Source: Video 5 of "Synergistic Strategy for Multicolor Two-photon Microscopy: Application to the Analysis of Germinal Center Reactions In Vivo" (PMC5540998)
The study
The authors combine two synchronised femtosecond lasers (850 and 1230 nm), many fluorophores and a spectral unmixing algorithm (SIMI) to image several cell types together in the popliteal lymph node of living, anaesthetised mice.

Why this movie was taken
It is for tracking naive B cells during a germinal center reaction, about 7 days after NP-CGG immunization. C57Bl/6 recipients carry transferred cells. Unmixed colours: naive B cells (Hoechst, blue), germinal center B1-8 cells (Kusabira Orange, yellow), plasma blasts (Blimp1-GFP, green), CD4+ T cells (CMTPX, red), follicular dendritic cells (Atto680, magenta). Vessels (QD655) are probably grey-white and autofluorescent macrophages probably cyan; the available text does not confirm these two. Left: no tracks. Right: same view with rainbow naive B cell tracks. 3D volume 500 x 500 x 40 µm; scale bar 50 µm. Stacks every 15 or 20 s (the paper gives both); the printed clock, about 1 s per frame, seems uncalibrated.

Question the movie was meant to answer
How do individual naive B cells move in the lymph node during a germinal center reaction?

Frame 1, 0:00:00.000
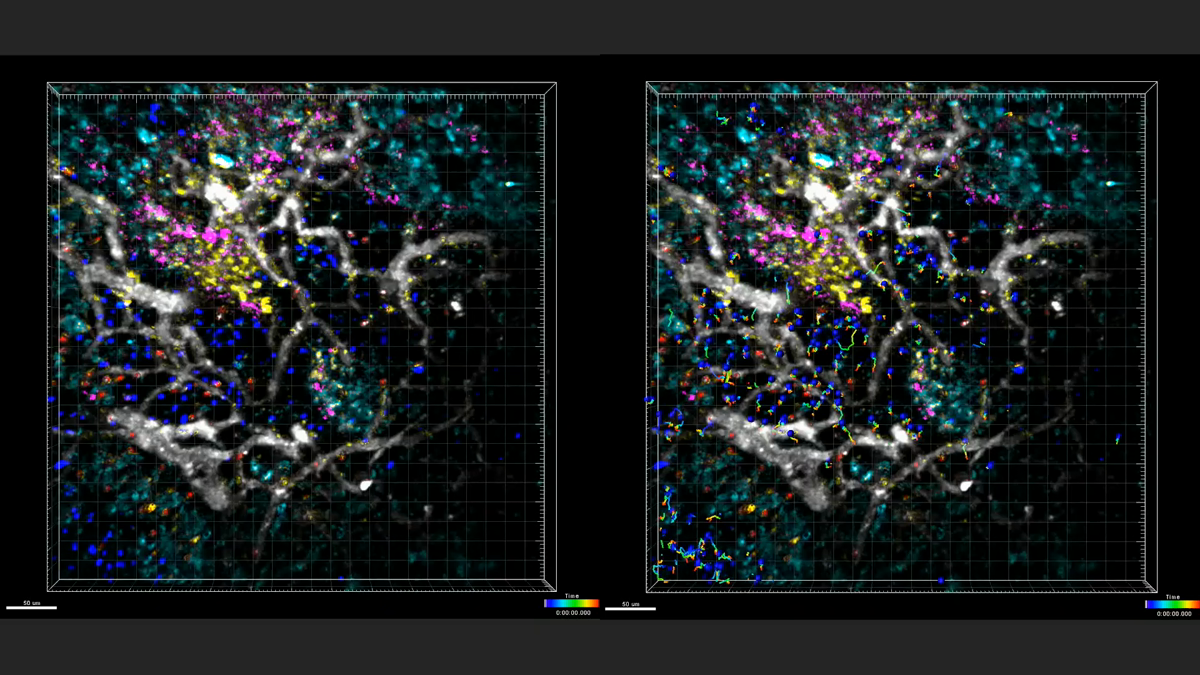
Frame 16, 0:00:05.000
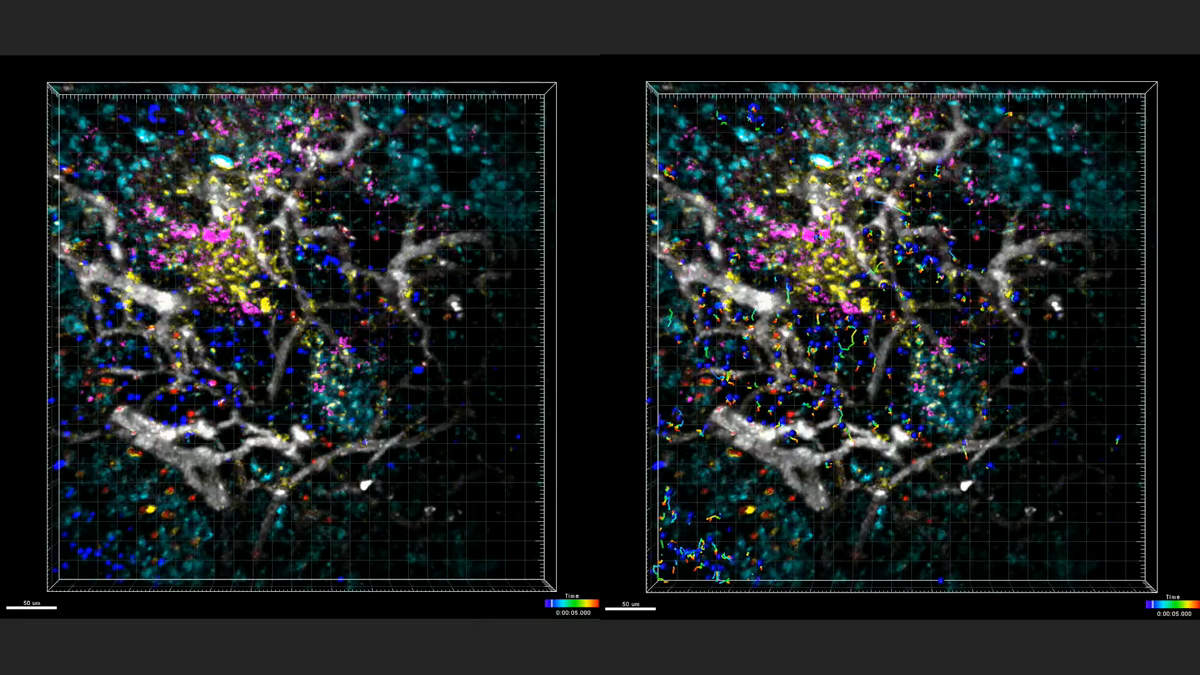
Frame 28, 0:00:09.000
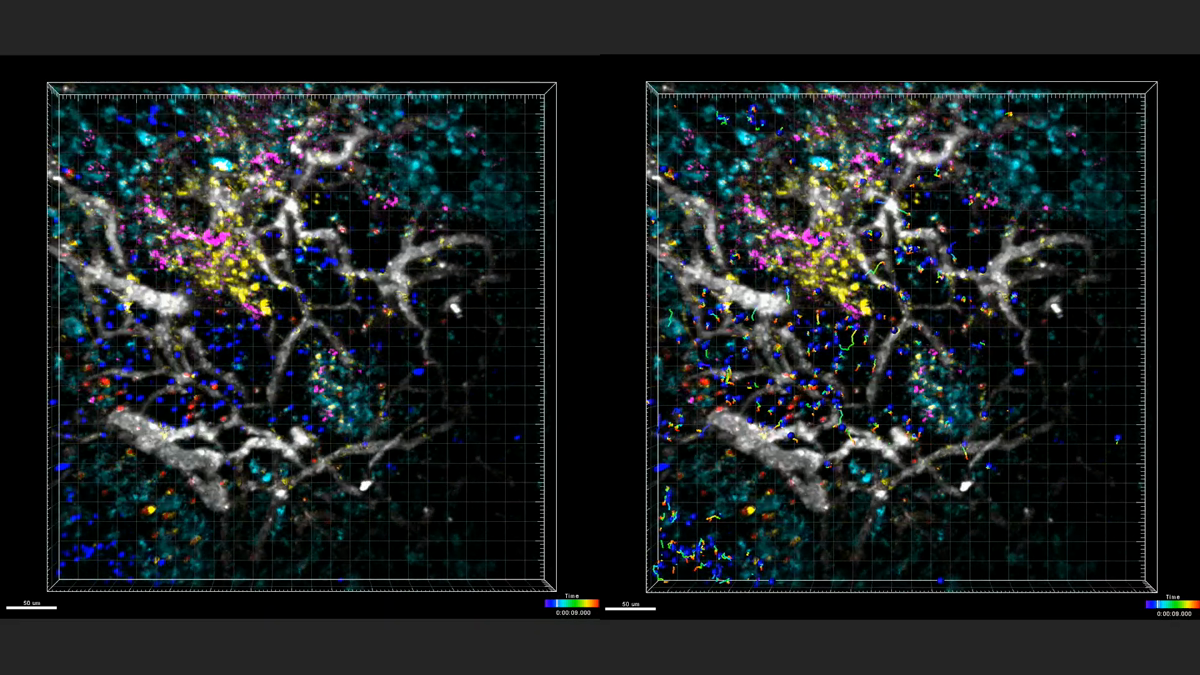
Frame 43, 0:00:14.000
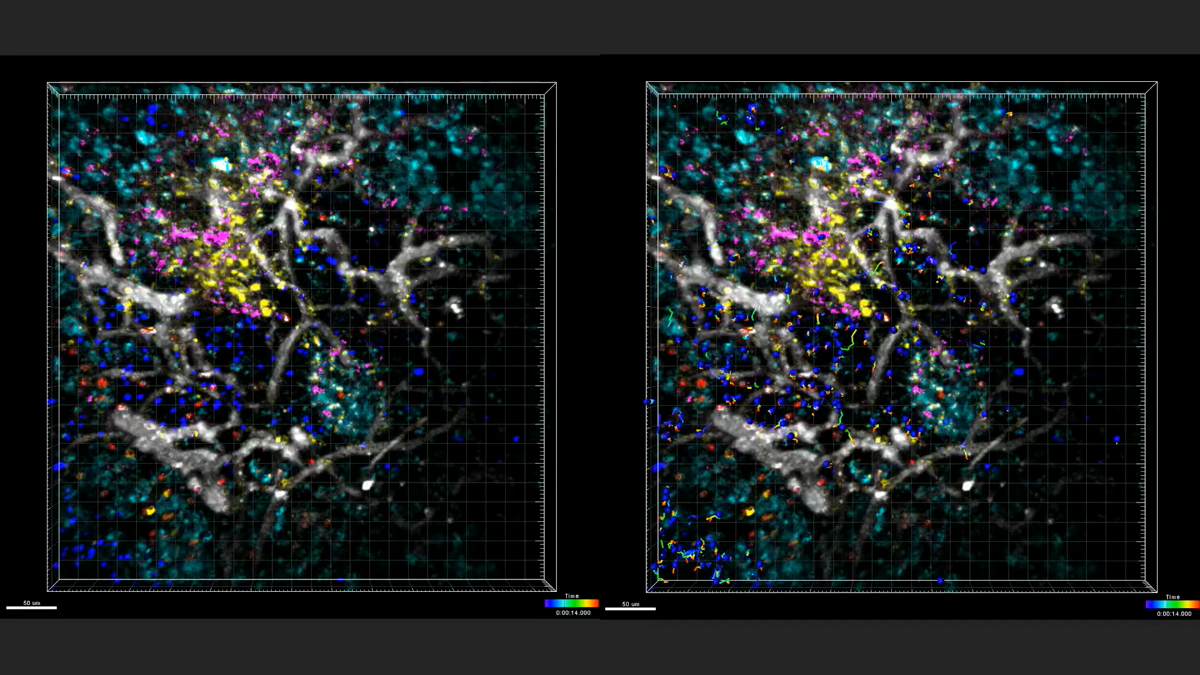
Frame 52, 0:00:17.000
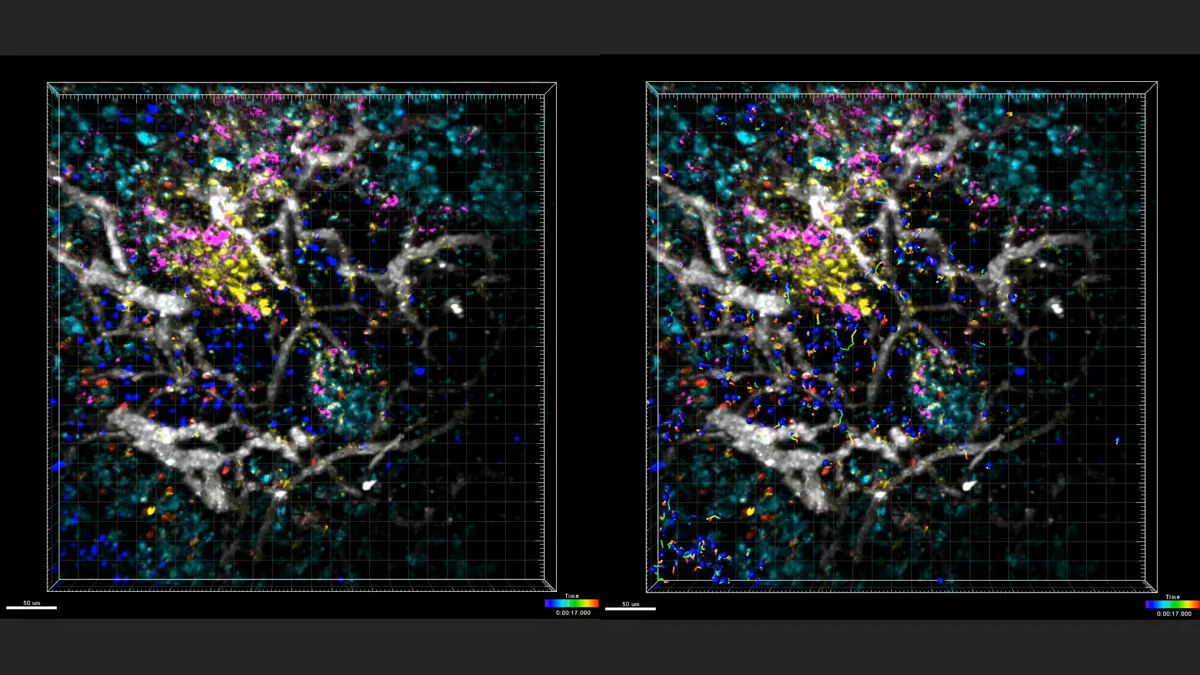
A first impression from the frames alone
Naive B cells are nearly arrested in a follicle where a T cell migrates fast. Seen: most naive B cells below the cluster shift a median of only about 1-2 µm over several stacks, throughout, while a CMTPX-labelled T cell runs about 24 and 19 µm in similar intervals. Established: naive follicular B cells usually move at several µm/min. The contrast within one volume argues against a general arrest from cold, hypoxia or anaesthesia. Inference: the B cells may be confined by the crowded mantle, short of chemokine guidance, selectively impaired by Hoechst plus short-pulse excitation, or already immobile or dying. Because they are the tracked population, this bears directly on the movie's question.

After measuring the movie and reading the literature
Naive B cells creep while some T cells run
In one lymph-node recording, about two thirds of the tracked Hoechst-labelled naive B cells (45-49 of 70-71) never move 5 µm within eight 3D stacks while a few T cells run 25-28 µm, but many T-cell tracks are slow too and the cause is untested.

Three things could not be tested: depth motion, the true stack interval, and Hoechst against another label. The cause therefore stays open.

What is seen: most naive B cells below the cluster barely shift. In the mantle 45-49 of 70-71 drift-corrected tracks never cover 5 µm in eight stacks, with a median step near 0.7 µm, or 2.0-2.8 µm/min in plane at 20 or 15 s. Swapped identities do not explain it. Simulated cells at 6 µm/min are recovered at 1.4-1.55 µm per step, and the real B-cell image stays correlated much longer (0.72 against 0.15 at eight stacks).

Is this arrest? Across the field, the 79 longest tracks move a median 4.8 µm net over at least 35 stacks, and a tenth move 1.7 µm or less, so the reader's phrase fits the slowest cells. But mean squared displacement keeps rising to sixteen stacks, three cells run 19-20 µm, and pace does not decline. My static control is mixed: it supports real movement at one linking gate and not at the other.

The T-cell contrast is real but was chosen from the fast tail. The fastest T cells run 25-28 µm in eight stacks, which rules out a whole-node arrest. Yet 7-8 of 21-24 mantle T tracks also stay under 5 µm, and the ten longest T tracks move a median 5.7 µm net, like B cells. The median T step is about twice the B step.

The paper already reports this direction: 10.55 against 6.30 µm/min, displacement rates 4.20 against 1.93. What does not fit is absolute speed. My displacement rates are about twofold low for both populations and speeds more so, even after allowing for depth and 15 s. A shared shortfall hints at time base, projection, axial noise or track selection; this is inference, and the frame time favours 20 s, which widens the gap.

Wild-type naive B cells in popliteal nodes elsewhere move 7.9 µm/min, so true hypomotility remains possible. Video 6, one independent movie, also shows slow Hoechst B cells on an inferred scale. That argues against dual-laser excitation as sole cause but cannot test the dye; dye effects are known for T cells.

Verdict: slow B cells confirmed in this recording; near-arrest fits a subset; B slower than T is in the paper; cause undetermined. Raw 3D tracks with time stamps would settle the speed, and co-transferred non-Hoechst B cells the cause.

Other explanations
1. Hoechst-related impairment, dye or excitation (about 20%). For: slow Hoechst B cells in both recordings; published wild-type naive B cells in popliteal nodes move 7.9 µm/min with motility coefficient 20.7 µm2/min, against roughly 1 here (2D, 20 s, inference); dyes alter T-cell motility (CFSE, CMTMR, not Hoechst). Against: no slowing over 41 stacks, though earlier harm is not excluded; slow with one 930 nm laser too; T cells also short of the paper's values. No non-Hoechst comparator.
2. Crowded mantle or weak guidance (about 15%). For: mantle and upper-right steps 0.65-0.68 against 0.85 µm in the lower-left cluster (90, 15 and 34 tracks). Against: no MSD plateau; slow cells in Video 6 too.
3. A majority of cells dead or dying (about 6%). Against: MSD keeps rising and some cells run. Not excluded for a subset: a tenth of the 79 long tracks moved 1.7 µm or less net, and the static control is mixed.
4. Identity swaps hiding fast motion (about 1%): rejected by simulation and link-free correlation.
5. Motion mainly in depth (about 5%): a 40 µm slab limits it and 79 B tracks last at least 35 stacks; not measured.
Remainder: other or mixed.

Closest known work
Nearest: PMC5540998 (source, opened): same cells, already reports B slower than T and a low B displacement rate; differs in calling the B speed normal. What is left as new is only an unexplained shortfall of in-plane motion in the movie against the plotted speed, which is not a biological finding.
PMC9627044 (opened at passages): naive B cells in mouse popliteal follicles, wild type 7.9 µm/min and 20.7 µm2/min, DOCK2-deficient 4.0 and 3.6; no germinal-centre or Hoechst comparison in the passages read.
PMC4431811 (opened at passages): dyes change T-cell speed and turning; CFSE and CMTMR, not Hoechst or B cells.
PMC5165234 (opened at passages): 1-2 min persistence in two-photon data; speed depends on sampling interval.
PMC3228727 (opened at passages): model of mantle naive B cells, no measurement.
PMC3522675 (opened at passages): motility as a photodamage check in germinal-centre B cells.
PMC2732400: attempted, not available.

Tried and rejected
Identity swapping: rejected (gates 6, 9, 12; simulation; link-free correlation). Global drift: corrected. Progressive slowing: absent. Strict confinement: no plateau to lag 16. Static noise floor: inconclusive, since cyan, yellow and vessel spots flicker and give larger apparent steps than B cells, and the cyan result reverses between gates 6 and 12. Authors' tracks by panel subtraction: fragmented by background, so only indicative (mantle median bounding diagonal 5.7 px over 71 B components, 14.4 px over 31 T components). Two searches for Hoechst effects on lymphocyte motility found no direct test.

